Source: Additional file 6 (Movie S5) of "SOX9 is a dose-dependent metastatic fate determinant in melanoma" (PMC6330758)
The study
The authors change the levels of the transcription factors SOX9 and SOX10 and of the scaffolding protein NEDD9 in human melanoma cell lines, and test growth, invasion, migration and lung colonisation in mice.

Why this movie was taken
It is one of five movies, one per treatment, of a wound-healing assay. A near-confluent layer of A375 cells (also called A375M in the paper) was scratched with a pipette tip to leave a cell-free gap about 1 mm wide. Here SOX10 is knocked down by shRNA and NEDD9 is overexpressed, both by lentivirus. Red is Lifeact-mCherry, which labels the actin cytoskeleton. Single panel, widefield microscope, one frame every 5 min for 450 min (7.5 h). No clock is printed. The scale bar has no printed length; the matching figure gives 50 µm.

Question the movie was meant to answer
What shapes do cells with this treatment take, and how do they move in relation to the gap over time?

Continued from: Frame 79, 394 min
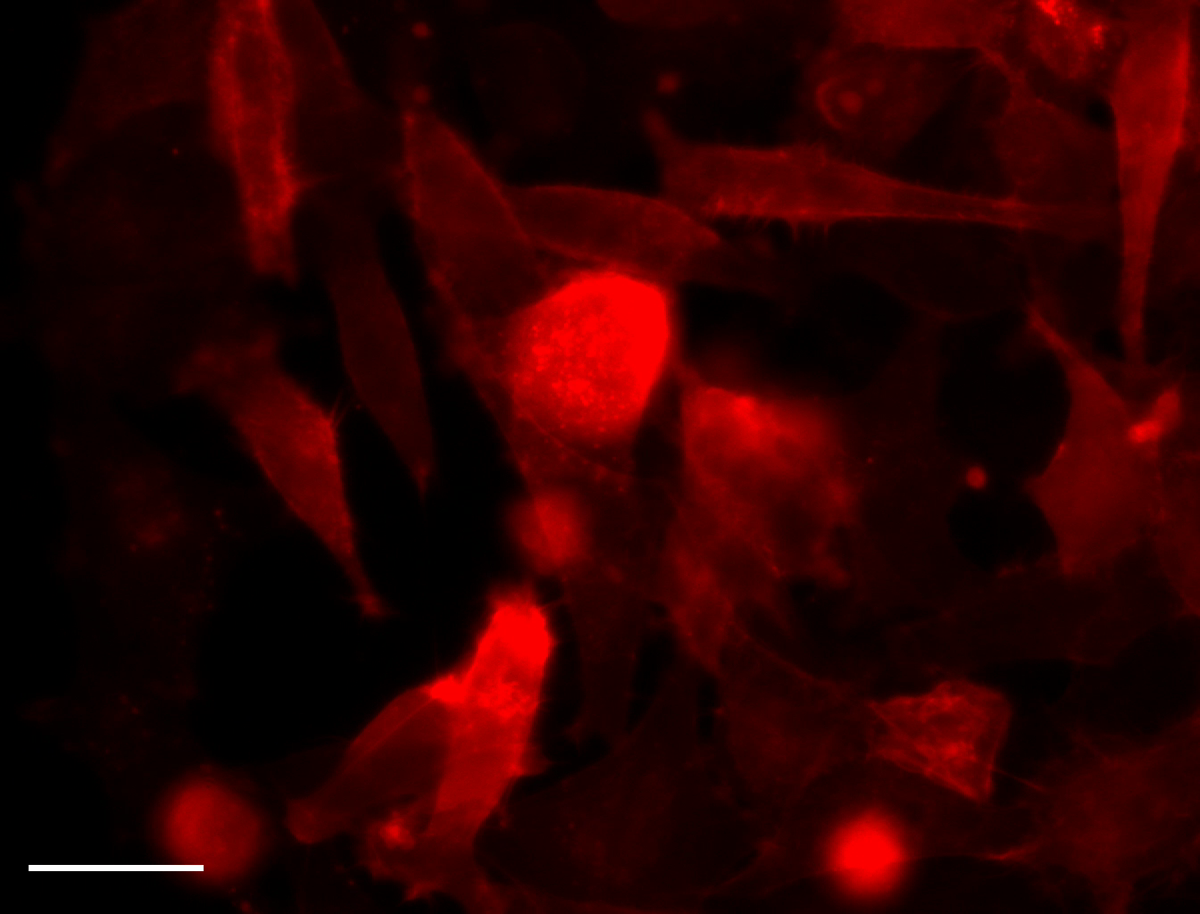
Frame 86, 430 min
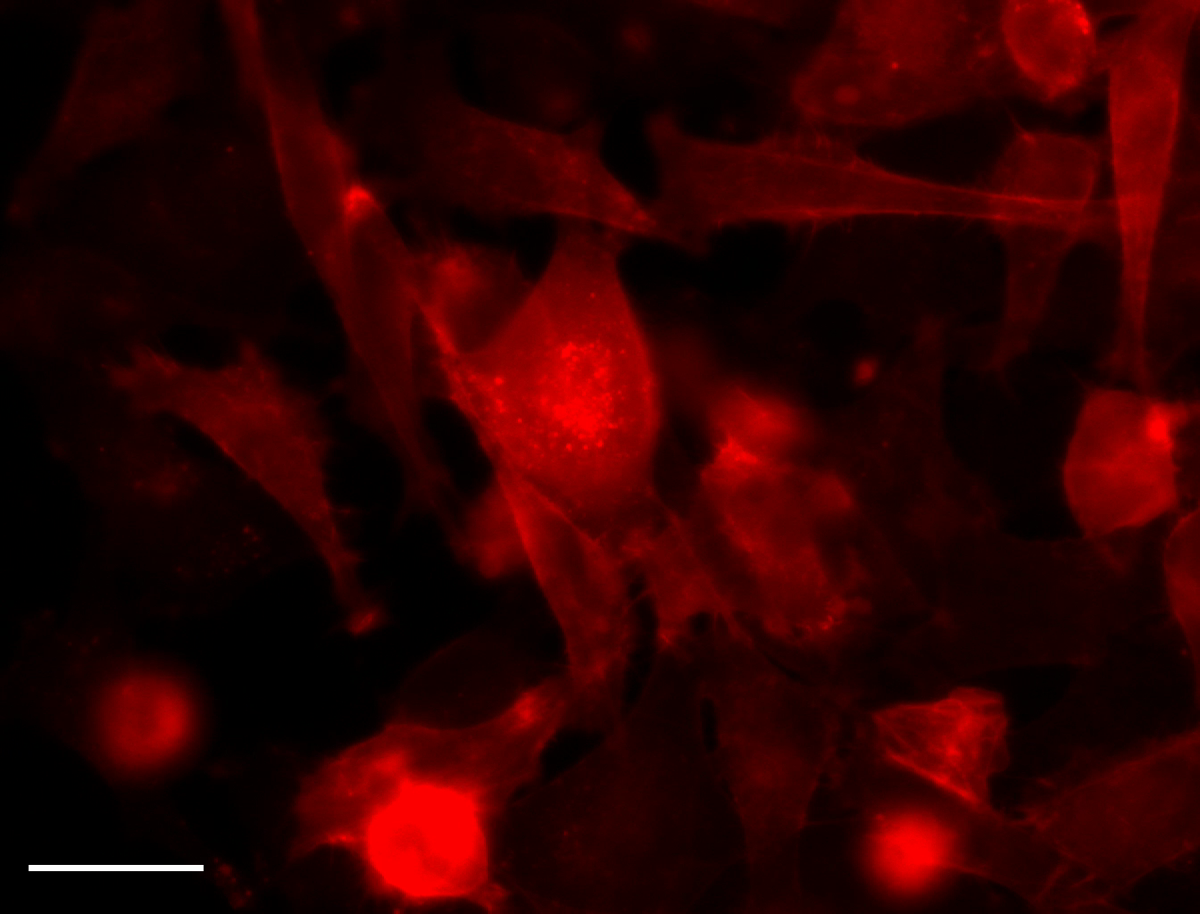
The two large margin cells exchange states. The rounded cell finally respreads: it sends a point toward the gap by 404-415 min and another along the wound by 420, then flattens into a kite with concave edges. Its dimming largely reflects thinning. It remains undivided, so its long rounding was probably reversible contraction, with new adhesions now holding it open. A strip below it may be its own sheet or an underlying neighbour.

The bright margin leg does the reverse. Its upper end frays into fine spikes by 404 min, probably retraction fibres on failing adhesions, then withdraws. By 430 it has snapped into a ball, leaving the other leg spread beside it, which confirms two cells. Cortical contraction is likeliest, though mitotic rounding is possible.

Farther up the margin, an elongated cell recoils about 60 µm by 404 min. The ragged-fronted cell widens its front some 15-20 µm gapward while its tail holds, gathering a Lifeact-rich knot by 425: protrusion without rear release.

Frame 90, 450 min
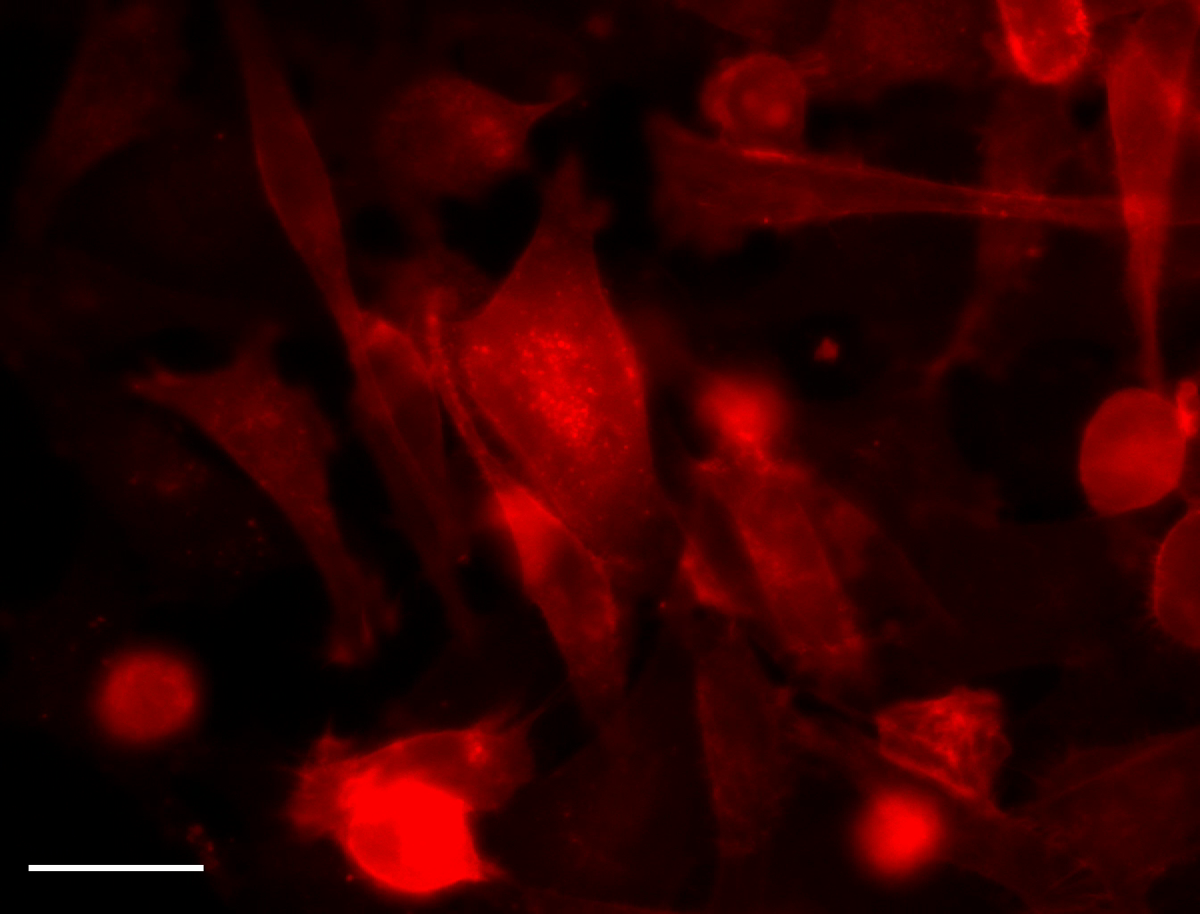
The cells finish the movie still trading anchors individually. Behind the margin, the flat cell overlapping the kite-shaped cell loses its inner anchor by 435 min. That tip recoils roughly 30 µm into a Lifeact-rich corner, and the body rounds gapward into a pear with a thin tail, again fitting adhesion failure under actomyosin tension. Farther back, a ring-like round cell appears between 440 and 445 min as a broad dim cell is lost, probably that cell contracting.

The kite cell stays spread and undivided. Its side pulls away from a long thin process by 450, showing that the strip below is a separate neighbour. The bright balled cell grows angular with a short foot, suggesting early respreading.

The ragged-fronted cell disperses its rear knot into a small spread foot and loses a few micrometres at its front: re-adhesion, not rear release. The thin, faint leading cells now reach almost across the field, so the remaining dark space is a sliver beyond them plus enclosed holes, together under a tenth of the view. Overall, these cells are mostly elongated or flat and mesenchymal, with mostly reversible rounding; single cells turn and recoil often, yet the front has moved a long way into the gap.

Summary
Actin-driven protrusion, adhesion and contraction move these A375 cells individually, yet the front advances throughout. The mixed rounded and flat population seen at 0 min partly respread by 40 min, when the margin was already moving. The gap cell extended and withdrew processes, stretched to about 160 µm by 192 min, and lost its excursion when its outer end recoiled by 273 min. Very thin cells with little Lifeact then led, met by about 359 min and enclosed bare holes. Along the lower margin the leading point moved at least 170 µm by about 410 min, when it left the field. Behind the margin, cells often moved front first, then abruptly pulled in the rear, as at 263 and 319 min, probably through myosin tension as adhesions failed.

The big spindle cell that recoiled at 319 min rounded by 334, respread after 404 and was kite-shaped by 430. From 217 to 450 min its body moved about 130 µm gapward, assuming its identity held through overlaps. Specks on the bare substrate shift only a few micrometres over the first 190 min, so the early advance is real movement.

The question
The movie largely answers it. Cells are mostly elongated, spindle-shaped or flat with pointed ends (217, 339, 450 min), a mesenchymal pattern. Rounding is a minority state, often reversible (0, 101, 339 min); two round cells at the front disappear instead, one fading by 121 min and one lost abruptly by 142. Cells move singly, turning, retracting and stepping gapward, and touch neighbours without moving as a coherent sheet. Bare substrate falls from about half of the field to under a tenth. Only one wound edge is visible, so closure of the whole gap cannot be judged. In single companion fields, scrambled-control cells are similarly spread and elongated, while the SOX10-knockdown margin holds more rounded clumps, though faint flat cells lead there too. That fits a NEDD9 contribution but does not prove it; in other work SOX10 knockout itself made melanoma cells travel farther in scratch assays (PMC8927161). Rac and Rho activity are not measured.

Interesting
First, rear recoil may supply much of the displacement of some cells: ends snapped in by about 60-100 µm or more within five to ten minutes (273, 319 min). This could mean strong rear adhesion under stored tension; in fibroblasts NEDD9 stabilises focal adhesions and slows 2D migration (PMC3324407). I am fairly sure of the recoils, less of the mechanism. Paxillin imaging, traction microscopy and ROCK or myosin inhibition would test it.

Second, one cell stayed mostly rounded for about 70 minutes, then spread undivided, and I saw no clear division in 450 min. Non-mitotic rounding is fairly likely there. Reduced proliferation after SOX10 loss is known in melanoma (PMC8927161) and could contribute, but few cells were followed and blur could hide divisions. A histone marker, EdU and matched controls would test it.

Third, cells differ sharply in travel: thin leaders with little Lifeact crossed most of the field, while one textured deeper cell stayed within about 10 µm from 101 to 450 min. Adhesion stability, position, or NEDD9 and SOX10 levels could differ; confidence in the cause is low, and faint Lifeact may only mean thinness or low reporter expression. Tracking cells, then staining those same cells for NEDD9, SOX10 and paxillin, would test it.

